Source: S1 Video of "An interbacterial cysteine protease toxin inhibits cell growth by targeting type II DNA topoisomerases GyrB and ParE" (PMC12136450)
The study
The authors examine Cpe1, a predicted papain-like cysteine protease effector of Escherichia coli associated with the type VI secretion system, and its partner immunity protein Cpi1. They express the Cpe1 protease domain inside laboratory E. coli and ask what it does to the cells.

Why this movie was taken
It is the empty-vector control in a set of four time-lapse series; the others show cells expressing the Cpe1 domain, a version with the catalytic cysteine changed to alanine (C362A), or the Cpe1 domain together with Cpi1. The cells here carry a vector without the effector; the strain is probably BL21 (DE3), but the caption does not say. Live cells were spotted on a 1.5% agarose pad containing the inducers arabinose and IPTG plus antibiotics. Single panel, phase contrast, no fluorescent marker. 16 frames at 10-min intervals; the printed clock runs from 00:00:00 to 00:02:30, which with that interval reads as days:hours:minutes (2 h 30 min). Scale bar 2 µm.

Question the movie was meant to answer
How do the number, length and shape of cells without the effector behave over time under inducing conditions?

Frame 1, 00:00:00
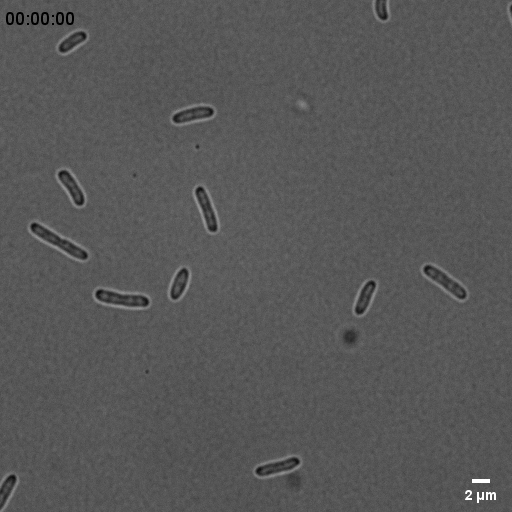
These *Escherichia coli* carry the vector without Cpe1, so they show how the host grows and divides when arabinose and IPTG are present but no effector is made. In *E. coli* generally, a rod lengthens as MreB-guided enzymes insert peptidoglycan along its side wall, while the poles stay largely inert. Once the chromosomes have replicated and separated, FtsZ forms a ring at midcell and the divisome builds the septum that splits the cell into two similar daughters. Cpe1 is a predicted papain-like protease, so its targets would be host proteins; which process it hits cannot be read from this control. The movie sets the baseline for cell number, length and shape, and tests whether inducers, antibiotics and the pad alone disturb them.

At the start the cells are scattered and well separated, with ten lying wholly in view. All are smooth, phase-dark rods with intact outlines, which argues against lysis. Their lengths run from roughly 3.5 to 7 µm, as expected of an unsynchronised population: the shortest are probably recently born, and the longest narrows at midcell, so it is probably already dividing. Another long cell has a faint midcell notch. Growth itself cannot be judged from one frame.

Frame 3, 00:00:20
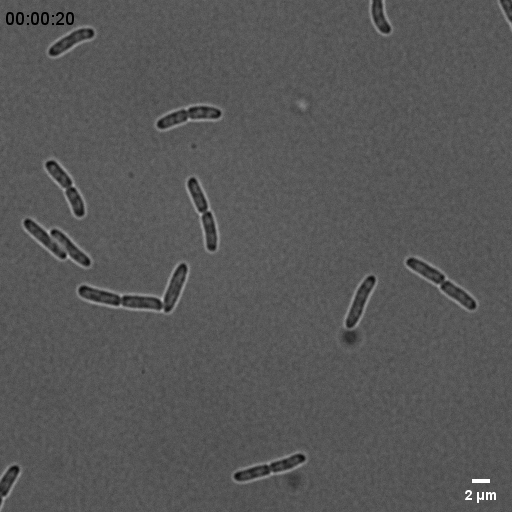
The cells are elongating and dividing together, so the inducers, antibiotics and pad are not blocking either process. Over 20 minutes individual rods or their paired daughters gain roughly half their starting length with little change in width, equivalent to a doubling time of about 30 to 35 minutes. This is what side-wall growth predicts.

Seven of the ten rods have formed a deep midcell cleft, giving similar halves; the three shortest have lengthened to about 6 µm without one. Division therefore follows growth, probably because short, younger cells must still add length and finish segregating their chromosomes.

The rod already narrowed at the start was cleft first, by 10 minutes, and its daughters have since slid partly side by side, so they have separated. The other pairs remain end to end, and phase contrast cannot show whether their cytoplasms are sealed. Elongation probably drives the sliding, as growing sisters push against each other and the pad resists. No cell has lysed or swollen.

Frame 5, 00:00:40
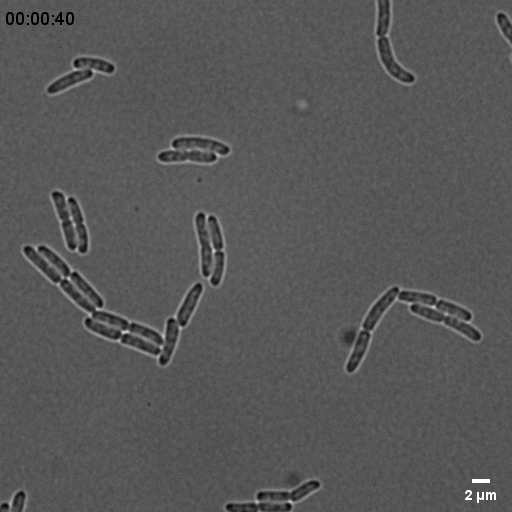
The population has finished its first round of division and most lineages are well into a second, so growth and septation stay coupled with inducers present. All three late rods have now cleft at midcell, bearing out the idea that they were only younger. Of the 14 daughters from the earlier pairs, about 11 have a midcell cleft again, 20 to 30 minutes after the last one. The ten founders thus give roughly 30 cells or cleft halves, mostly 3 to 5 µm long, close to the shorter founders.

Lineages lengthened about 1.75-fold in 20 minutes, a doubling time near 25 minutes. That is faster than my earlier estimate, probably because the cells were still adapting to the pad.

Most remaining pairs slid side by side within ten minutes, and the last followed by 40 minutes, so these daughters had separated. Septal hydrolysis by amidases probably freed them, and elongation pushed them past each other into four-cell arrays. The cells show no filamentation, swelling or lysis.

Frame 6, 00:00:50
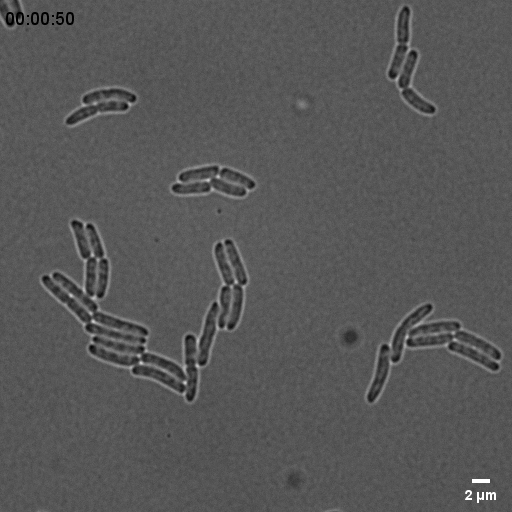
The cells keep growing near their maximal pace. The elongating daughters of the earlier dividers lengthened about 1.3-fold in 10 minutes, consistent with a doubling time near 25 minutes, and width barely changed. All their lineages still in view have now completed the second midcell cleft, including the three daughters that lagged at 40 minutes. One lineage has already started a third round, with a cleft in a rod of about 7 µm.

Two of the six daughters of the late founders now have a cleft, and the others are mostly 6 to 8 µm long without one. They are probably just later in their cycle, since Cpe1 is absent.

Growth is also reshaping the microcolonies. Sister rods bend apart at their septa, and two neighbouring lineages that met end to end have rotated into a stack of four parallel cells. Expansion against pad friction probably causes this buckling, perhaps aided by capillary pull under the agarose. One lineage left view as the field shifted, so its absence is not cell loss; no cell has lysed.

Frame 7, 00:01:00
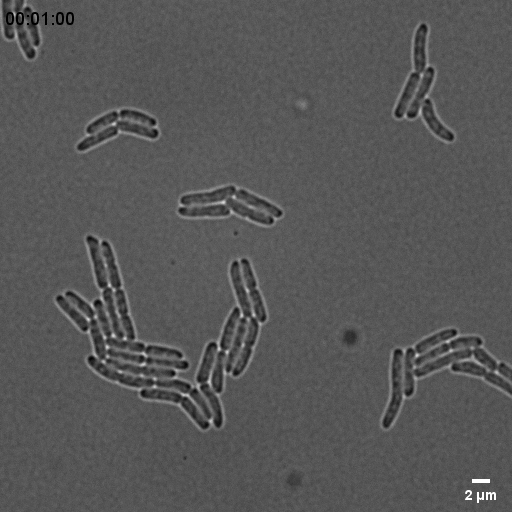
The third round of division is now sweeping through the early-dividing lineages, still matched to elongation. Undivided rods lengthened about 1.3-fold in 10 minutes, again a doubling time near 25 minutes at nearly constant width, and cells plus cleft halves rose from roughly 37 to 52 among the lineages followed.

Timing varies between lineages and even between neighbours: about half the 28 second-round cells are cleft, while the two isolated four-cell groups have only elongated to 5–6 µm. In several side-by-side pairs, one rod has a cleft and its partner does not. Such scatter is normal in *E. coli*, where division probably follows a roughly fixed added length.

Five of the six late-founder daughters have now cleft, supporting mere delay. The sixth has reached almost 9 µm without a clear cleft, but it keeps growing and its sister divided, so it is probably a straggler. Newly separated ends pivot and slide into the packed arrays; no cell swells or lyses.

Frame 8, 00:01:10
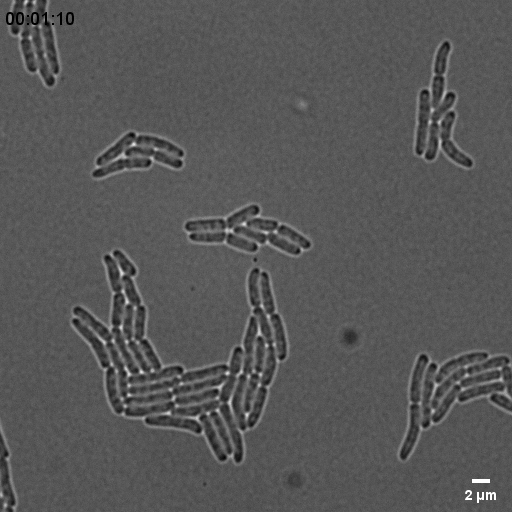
The third round of division has now reached the slower lineages. Across the three isolated four-cell groups, nine of 12 rods have cleft, giving about 21 cells or cleft halves. The central group has completed the set, while the three rods without a clear cleft are 5.5–7 µm long and probably only later in their cycle. The almost 9 µm straggler has reached about 11 µm and cleft near midcell, so its division machinery was delayed rather than blocked.

Undivided rods again lengthened about 1.3-fold at nearly constant width, so crowding has not yet visibly slowed growth.

In the largest cluster, aligned rods lengthened along a shared axis, and their stack pushed out to meet the neighbouring column, closing the gap between them. At the freer colony edges, new daughters kink and slide apart, probably because growth pushes separated poles off axis. No cell swells or lyses; cells newly visible at the margin reflect field drift.

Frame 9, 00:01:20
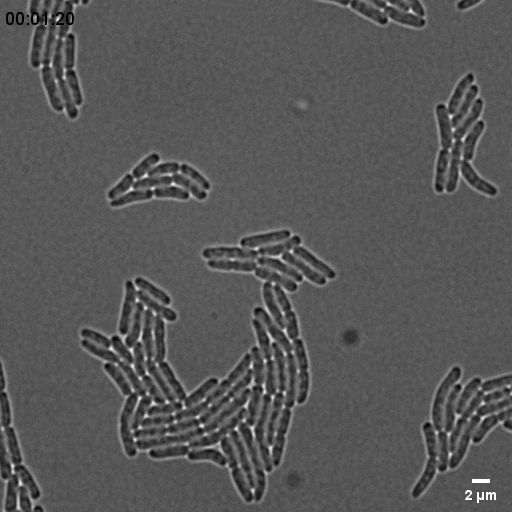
The slower lineages have caught up, so their third round was late rather than blocked. All three rods that lacked a clear cleft at 01:10 have now divided or cleft, and the three isolated groups hold eight cells or cleft halves each. An eightfold rise in 80 minutes averages about 27 minutes per round, close to the doubling time measured from elongation, so division is keeping pace with growth. In the central group, which divided first, all eight cells lengthened about 1.3-fold to roughly 5–6 µm without a clear new cleft: they are growing toward a fourth round.

In the largest cluster, many rods of the once-straight stack have cleft, and the stack has bowed, its far half tilting steeply toward the neighbouring column. End-to-end growth between flanking columns probably compressed it until it buckled. The column's tip has meanwhile reached the central group. Elsewhere, end-to-end daughters have slid into parallel stacks, showing they had separated. No cell swells, lyses or filaments.

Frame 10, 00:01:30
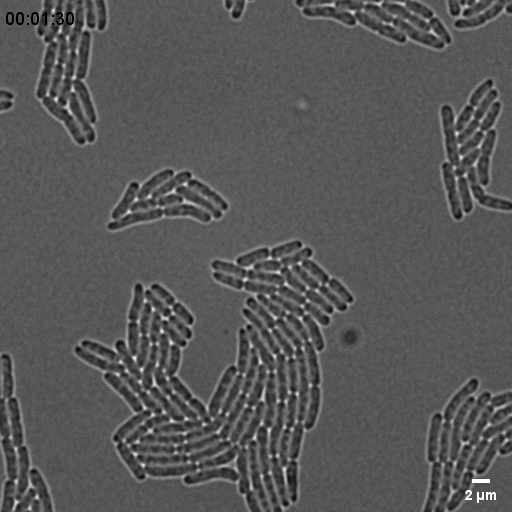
The fourth round of division is now under way, but each lineage keeps its own schedule. In the central group, all eight cells have cleft within this 10-minute step, giving about 16 cells or halves. In the right-hand isolated group about six of eight have cleft, while in the left-hand one only about two have and a third is just notched. Their uncleft cells have grown about 1.3-fold, many to 5–6.5 µm, so these lineages are probably just later in their cycle. The synchrony within groups probably reflects shared recent ancestry. New halves are mostly 3–4 µm long, much as in earlier rounds, so size at division is holding roughly steady rather than drifting.

In the largest cluster, many more rods have cleft, and the bowed stack has folded sharply. Its far half now lies almost parallel to the adjoining column, which has packed against the central group. Continued elongation probably drives this fold, with the new septa acting as hinges. No cell visibly lyses or swells.

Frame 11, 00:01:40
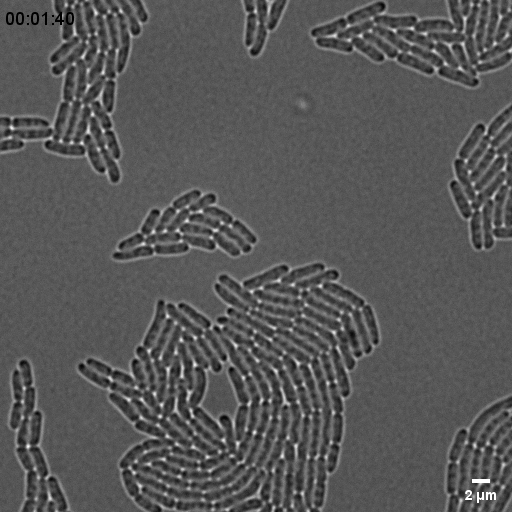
The slow left-hand isolated group has now completed its fourth round. Nearly all of its uncleft cells have divided within this 10-minute step, bringing it to about 16 cells or cleft halves, mostly 3–4.5 µm long. One founder giving 16 in 100 minutes averages 25 minutes per round, so its earlier lag was only a phase difference. The central group, which divided just before, is in the complementary stage: its outer cells have lengthened roughly 1.3-fold, to about 5 µm, with little change in width. Elongation therefore shows no clear slowing despite the packing.

Expansion is also merging neighbouring lineages. The two arms of the largest cluster have met, enclosing a pocket of bare pad a few micrometres wide. Rods around it follow curved rows, and a few individual rods bend, probably under compression from growing neighbours. Near the upper left, rods from an adjoining group now abut another column. I see no lysis, swelling or filamentation.

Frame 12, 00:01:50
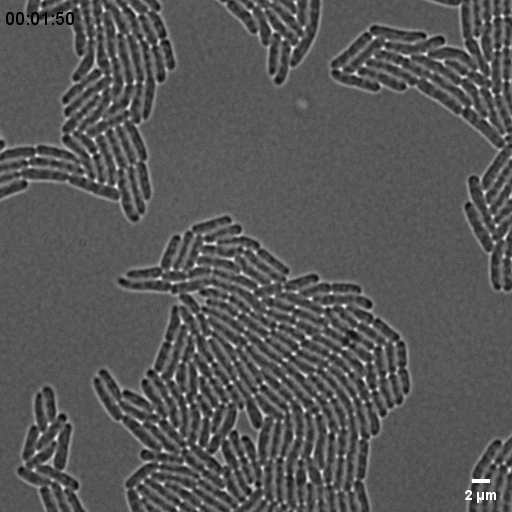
The largest cluster has absorbed the left-hand isolated group, because expansion on both sides closed the roughly 2 µm of bare pad between them. Along most of the seam the two lineages already lie nearly parallel, as growing rods rotate when pressed together. The enclosed pocket has shrunk from about 7 µm long to about 3 µm as surrounding rods lengthened and slid into it, so the cells are filling free space in a single layer.

Growth and division remain coupled. The absorbed group, which had just finished its fourth round, has lengthened about 1.3-fold to roughly 4–6 µm, mostly without new clefts. Several rods on the cluster's outer edge, probably the central group's, have instead cleft into halves about 3 µm long, opening a fifth round.

The narrow chain near the left margin has kinked into a zigzag, probably buckling at its cell junctions as its rods elongated against pad friction. I see no lysis, swelling or filamentation.

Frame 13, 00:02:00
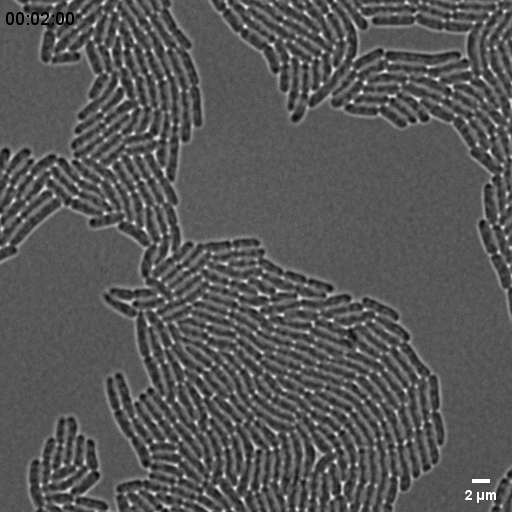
The population is entering a fifth round of division while expansion joins separate lineages into a continuous sheet. In the recently absorbed group, rods that were 4–6 µm long have mostly given way to cells or halves about 3–4 µm long, as expected if they completed the cycle they were partway through. Rods of the zigzag chain have also cleft, and the chain has collapsed into a compact fan, consistent with buckling followed by sliding.

The upper-left column has grown down to touch the largest cluster, and two upper-right lineages have met and enclosed bare pad. Within the largest cluster, the earlier pocket is no longer recognisable. A gap about 2 µm wide remains farther along the rows and may be its remnant. Growth pressure probably drives rods into such spaces.

Timing still varies: one rod bordering the new enclosure has lengthened from about 6 to 8 µm without a clear cleft, probably another straggler. I see no lysis or swelling.

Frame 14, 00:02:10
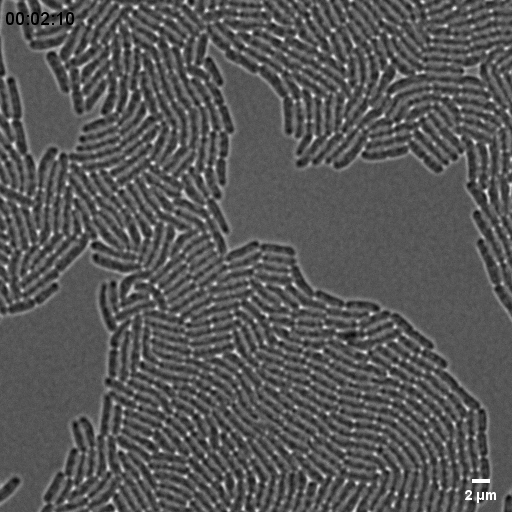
The separate lineages are fusing into one connected sheet, which now covers about three quarters of the view, and growth is filling the spaces between them. The narrow bridge linking the upper-left column to the largest cluster has widened from about 4 µm to more than 10 µm. Rods lengthen only about 1.3-fold in 10 minutes, but their extensions add up across colonies tens of micrometres wide, so both fronts can advance several micrometres and broaden the contact. Sliding and rotation of rods probably add the rest. The small isolated fan has also joined the largest cluster. The enclosed pad at upper right has shrunk to small gaps. The row where the straggler lay is now about 10–11 µm long, as expected if that rod kept growing. Bright junctions along its inner edge could be new clefts in it or cell ends in the next row, so whether it has divided is uncertain.

At the bridge's edge a rod is bent into a hook, consistent with elastic bending under load. Outlines are hazy in one patch of the cluster's interior; cells may be tilting out of the layer, or slightly out of focus. Rods remain mostly 3–6 µm long, with no clear lysis or swelling.

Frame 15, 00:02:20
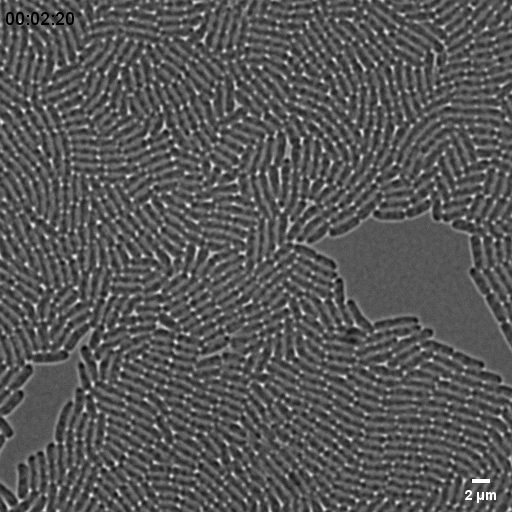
Bacterial growth has now packed most of the field into one sheet, because each colony's edge is pushed by the summed elongation behind it. If rods still lengthen about 1.3-fold in 10 minutes, a single-layer colony 40 µm across should advance each edge by nearly 3 µm. Two facing colonies could therefore close the roughly 6 µm channel between the upper-left column and upper-right lineages, as happened here. The left-hand colony, which already touched the column, has closed the channel above that contact and met the largest cluster below it, leaving two main areas of bare pad.

Rods along the new seam lie mostly parallel but leave slender gaps, so packing there is still incomplete. Beside the closed left-hand channel, stacked rods that were 4–5 µm long are now mostly segments of about 3 µm, indicating further division despite crowding. Hazy interior patches persist, but no clear second layer is visible. I see no filamentation, swelling or lysis, though individual lineages can no longer be counted reliably.

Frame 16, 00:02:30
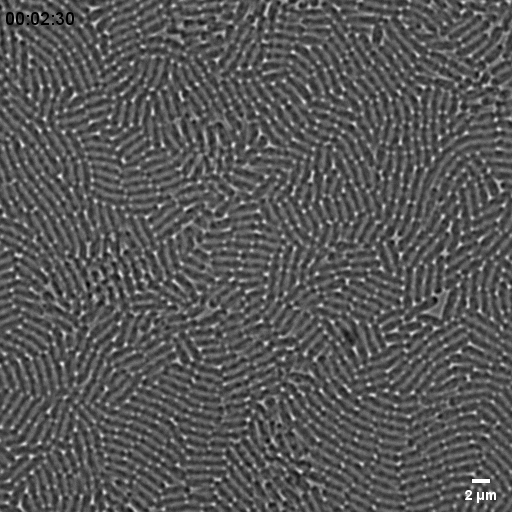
The bacteria have closed into a nearly confluent sheet, and growth has begun to outrun the pad surface available in view. Bare pad covered only about 7% of the field at 02:20. A 1.3-fold expansion would more than fill it, and both areas have closed except for a triangular gap about 2 µm wide. The surplus must push outward or upward. Several interior patches now show short, dark, overlapping profiles instead of ordered rods, so cells there are probably tilting or starting a second layer as in-plane pressure exceeds their hold on the pad. Local defocus could contribute, and lysis cannot be excluded inside those patches.

Where the left-hand fronts met, rods have packed into angled domains, probably because growth pressure aligns neighbours locally but not across the seam. Elsewhere cells remain regular rods, mostly 3–5 µm long, without evident filamentation or swelling. The control thus ends with cell number greatly increased and length and shape maintained, so inducers, antibiotics and pad alone do not arrest growth or division.

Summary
*E. coli* grows by lengthening at nearly constant width and dividing near midcell, which couples cell number to biomass. In *E. coli* generally, MreB-guided side-wall synthesis drives elongation and FtsZ organises the septum. Ten separated founders, about 3.5–7 µm long, began growing at once. Seven had a deep cleft by 00:20, and the three shorter ones followed by 00:40. After slightly slower initial growth, doubling took about 25 minutes: isolated founders gave eight cells or cleft halves by 01:20, and the left-hand lineage about 16 by 01:40.

Daughters separated and slid side by side, and growing rows buckled into curved, aligned packs, probably because elongation worked against neighbours and pad friction. A fifth round opened around 01:50–02:00 while colonies merged. Bare pad fell to about a quarter of the view at 02:10 and about 7% at 02:20. By 02:30 the cells formed a nearly confluent sheet, and some interior patches were probably tilting or starting a second layer. I saw no clear lysis or swelling, and the clearest overlong cell went on to cleft.

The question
The movie answers this clearly for cells without the effector. Their number rises about threefold by 00:40 and eightfold by 01:20 in the isolated lineages, then to confluence by 02:30. Length cycles between roughly 3 and 8 µm as cells grow and divide, with no lasting filamentation, and the cells remain regular rods. The frames at 00:00, 00:50, 01:30 and 02:00 show this best.

The answer is weaker late on: individual lineages cannot be counted from 02:20, and lysis cannot be excluded in the hazy patches. The inducers, antibiotics and pad thus permit growth and division, but this control alone says nothing about Cpe1's action or target. In the companion movies, cells with C362A or with Cpi1 also reach near-confluence as short rods, whereas cells expressing the Cpe1 domain become long filaments and still leave bare pad at 02:30.

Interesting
1. Division sometimes lags behind growth. One rod was about 11 µm long when its cleft appeared at 01:10, although its sister had divided earlier, so this may be chance variation in septum assembly or chromosome segregation. A second rod reached about 8 µm uncleft at 02:00, but its later division could not be resolved. I am confident of the first delay, less of the second, and unsure of the cause. FtsZ and nucleoid reporters with lineage tracking would test it.

2. Whether cells become shorter late is open. Many segments are about 3 µm long at 02:20–02:30, but new halves at 01:30 were already about 3–4 µm, so cell-cycle phase may explain them. Cell junctions per packed area changed little after 02:00. Nutrient or oxygen limitation could still reduce division size; a membrane dye, three-dimensional segmentation and perfused medium would test it.

3. Crowding may trigger layering. The 02:30 patches of short, overlapping profiles suggest compressed rods lifting from the pad, and similar patches appear in the crowded C362A and Cpi1 movies. In other work on *E. coli* under agarose, cells often left the single layer where colonies collided, which was attributed to mechanical squeezing (PMC4208374). My confidence is moderate; confocal stacks across pads of different stiffness would separate layering from defocus.

